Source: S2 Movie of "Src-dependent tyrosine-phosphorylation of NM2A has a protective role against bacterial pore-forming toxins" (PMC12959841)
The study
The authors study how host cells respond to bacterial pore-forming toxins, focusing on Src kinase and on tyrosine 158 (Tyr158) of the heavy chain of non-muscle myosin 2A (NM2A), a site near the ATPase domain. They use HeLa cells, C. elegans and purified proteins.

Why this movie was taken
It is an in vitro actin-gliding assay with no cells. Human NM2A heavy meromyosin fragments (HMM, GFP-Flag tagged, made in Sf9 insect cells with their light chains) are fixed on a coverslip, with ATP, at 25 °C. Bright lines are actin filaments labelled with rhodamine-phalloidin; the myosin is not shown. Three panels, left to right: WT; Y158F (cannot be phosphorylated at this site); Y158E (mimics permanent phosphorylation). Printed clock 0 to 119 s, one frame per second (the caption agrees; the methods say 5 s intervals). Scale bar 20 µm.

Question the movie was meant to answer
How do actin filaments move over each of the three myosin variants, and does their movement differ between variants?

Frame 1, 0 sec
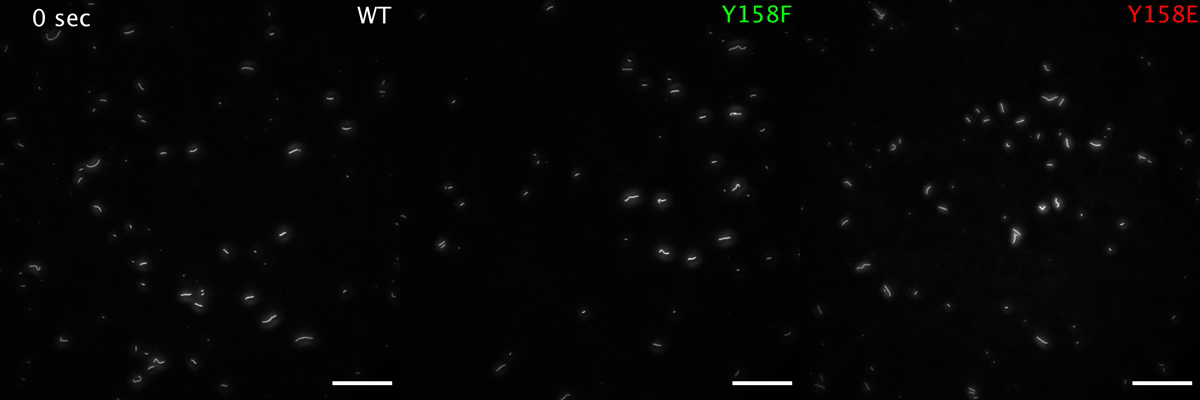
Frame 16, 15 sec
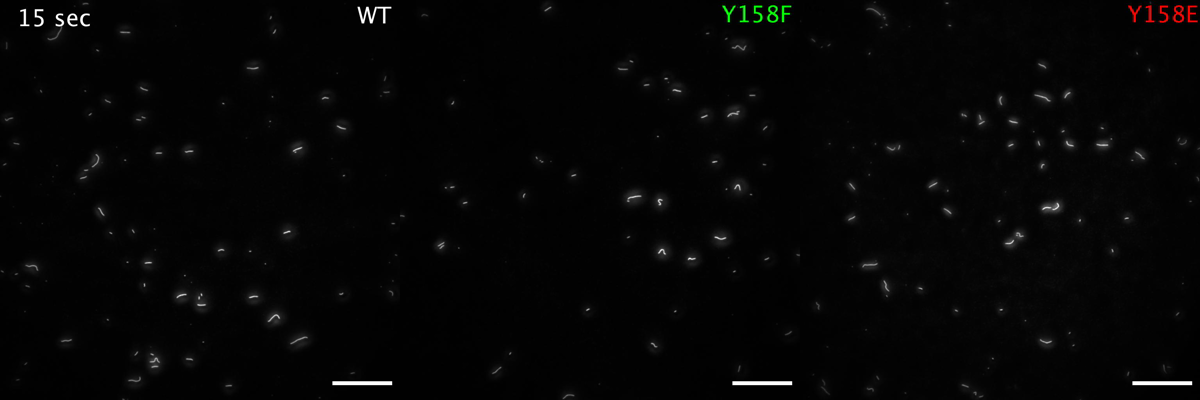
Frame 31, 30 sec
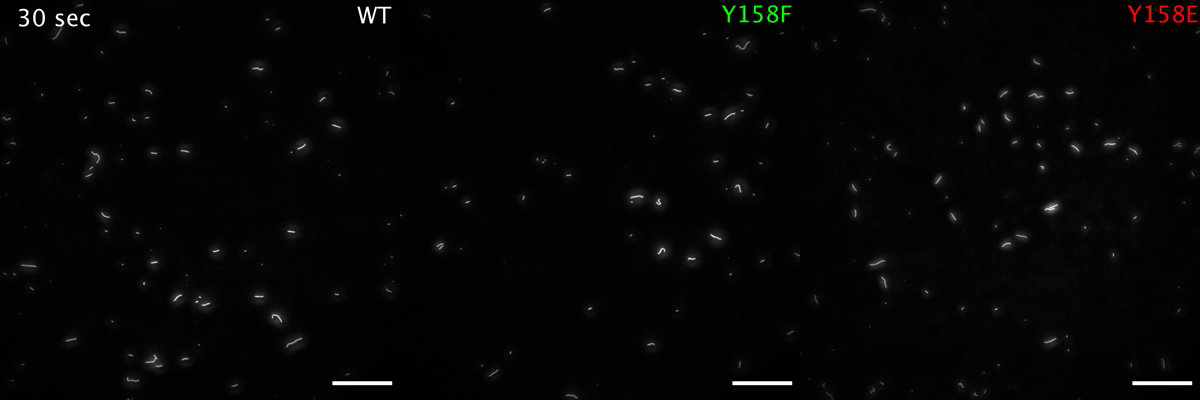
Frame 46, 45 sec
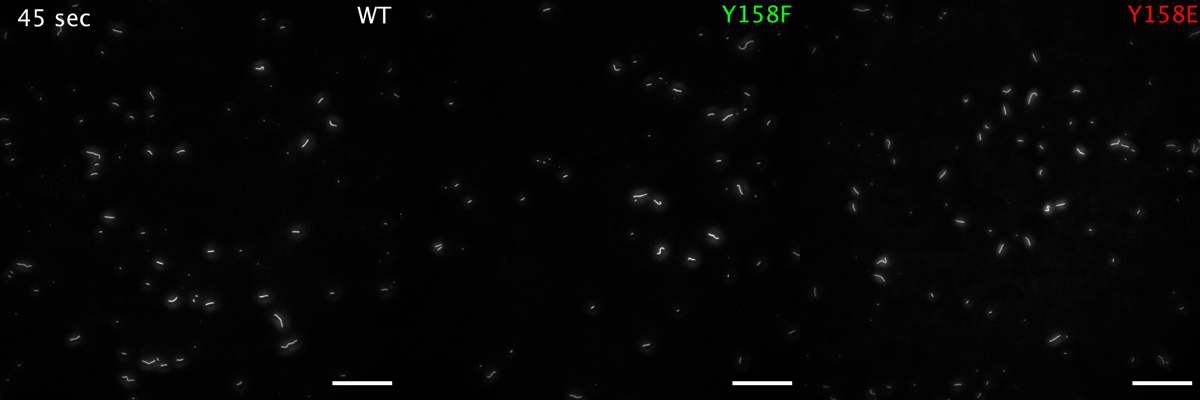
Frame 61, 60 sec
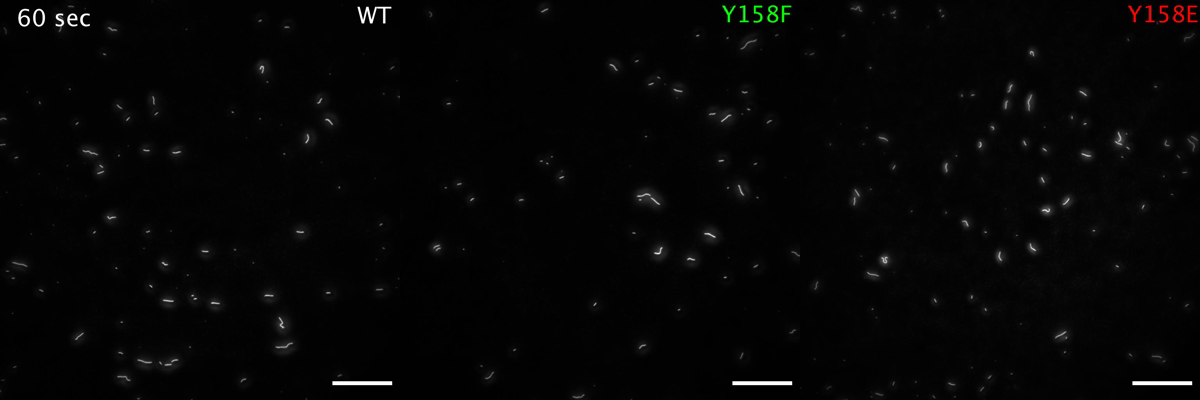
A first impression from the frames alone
The non-phosphorylatable Y158F motor glides actin clearly slower than WT, although nothing shows that the WT protein is phosphorylated at Tyr158. Frames: over every 15 s interval a typical Y158F filament covers about half to two thirds of the WT distance (about 0.06 against 0.10 µm/s in the notes), and Y158E is faster than WT. Knowledge: if purified WT is unphosphorylated at this site, losing the phosphorylatable hydroxyl should change nothing, so Y158F should match WT. Inference: either the tyrosine hydroxyl itself supports the ATPase or actin-bound cycle, or part of the Sf9-made WT is already phosphorylated so that WT is a mixture between the two mutants, or the Y158F preparation has fewer active heads or less phosphorylated light chain. These readings have different consequences for using F as the 'unphosphorylated' control in cells.

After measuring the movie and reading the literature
Mutant myosin's slow movie may be untypical
In the single field shown, actin filaments creep over the Y158F myosin at about half the wild-type speed, but the paper's pooled measurements put the two almost level, so most of the gap probably belongs to this one sample and not to the mutation, although the cause was not tested.

What cannot be tested comes first: there is one field per variant, and neither active heads, light-chain phosphorylation nor surface density can be seen. The speed difference is measured; its cause is not.

The first reader saw the movie correctly. In the field shown, 48 of 49 filaments on Y158F are slower than the median WT filament, and 83 of 103 on Y158E are faster. Median speeds are 101 (WT), 56 (F) and 138 nm/s (E), with F/WT at 0.53. The order holds across time, region and filament length and in image correlation without tracking.

Whether the Y158F motor itself is slow is another matter. Fig 4E pools at least five assays on three preparations, and there F sits just left of WT: about 155 against 160 nm/s by my by-eye reading, a ratio near 0.97. A typical speed in this F field is rare in the pooled F data. Actin-activated ATPase of F is not reduced. So the movie probably shows an unusually slow Y158F sample, and a movie captioned as showing no effect shows a larger one than the data it illustrates.

This is less than a refutation. The pooled plot comes from a tracking program whose filter settings I did not find. When I imposed smoothness filters on this movie, the F/WT ratio rose from 0.61 to about 0.72, and to 0.87 when only the steadiest tracks were kept, six of 49 for F. Filtering can therefore hide part of a real difference, though none I tried reached the pooled value. WT and E also run below their pooled curves here.

Why this sample would be slow is inference. F filaments move unevenly (39 of 43 above the WT median CV), which suits drag from inactive heads or unphosphorylated light chains, and a 20% inactive share is known to slow NM2A HMM about five-fold. But fast-moving E is uneven too (61 of 70), and F speed does not depend on filament length, so the pattern does not single out drag. The authors report comparable light-chain amounts between variants, which does not speak to light-chain phosphorylation.

A partly phosphorylated WT would explain the speed order, but ATPase does not place WT between the mutants; with non-significant differences that is weak evidence.

I put about 65% on a sample effect for most of the gap and 20% on a small real graded effect, F<WT<E. Per-preparation mean speeds would settle it. Interest is low: the order is already plotted, and only the mismatch between movie and plot is left.

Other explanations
(a) Y158F is truly about two-fold slower and pooling or filtering masks it: about 7%. For: 48 of 49 filaments; filter test. Against: no filter tried lifts filtered F above about 96 nm/s or F/WT above 0.87, against pooled 155 nm/s and 0.97; ATPase not reduced.
(b) A small true effect of Phe158 plus sample slowing, with the small effect being real: about 18%. For: pooled peak left of WT, broader, slightly more observations at zero and low speed. Against: no per-preparation speeds or statistics. It overlaps with the best reading for most of the gap.
(c) Sf9-made WT partly phosphorylated at Tyr158: up to 5%. For: WT lies between F and E in speed. Against: in mean ATPase both mutants lie on the same side of WT, though that difference is not significant, so this is weak; no phospho-measurement of the HMM found.
(d) Wrong interval or scale in the F panel: about 5%. For: methods say 5 s, caption 1 s; a rescaled WT distribution differs from F only marginally (KS p=0.054). Against: equal scale bars; CV at equal distance 0.37 against 0.20.
(e) Drift, tracking, noise, stuck filaments: not the cause.

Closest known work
Nearest: the source paper PMC12959841 (opened): same variants and order, much smaller pooled difference. What is left as new: only that the example movie shows a far larger F/WT gap than the pooled plot.
PMC10480317 (opened): NM2A HMM, 274 nm/s, slowed to 53 by 20% of a non-moving isoform; same assay, different cause.
PMC6494787 (opened): dead heads reduce speed and motile fraction and vary between preparations; muscle HMM.
PMC10377941 (opened): Y158F and Y158E in HeLa cells; no gliding in the passages found.
PMC10770755 and PMC12546999 (opened; no match for the search words): NM2A mutants and motor structure.
PMC5524339 (abstract only): non-motile mutant gives intermittent movement.

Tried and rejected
Drift, lag and length class; time, region, bright-only and stuck filaments; image correlation; duplicated frames; time or scale error through unevenness at equal distance. Tests that did not favour my reading: smoothness filtering narrows the F/WT gap; no length-speed relation in F; E is uneven too; rescaled WT distribution not clearly different from F (KS p=0.054). Literature searches on Sf9 tyrosine phosphorylation, equivalent tyrosine mutations and the FAST method gave nothing directly usable.

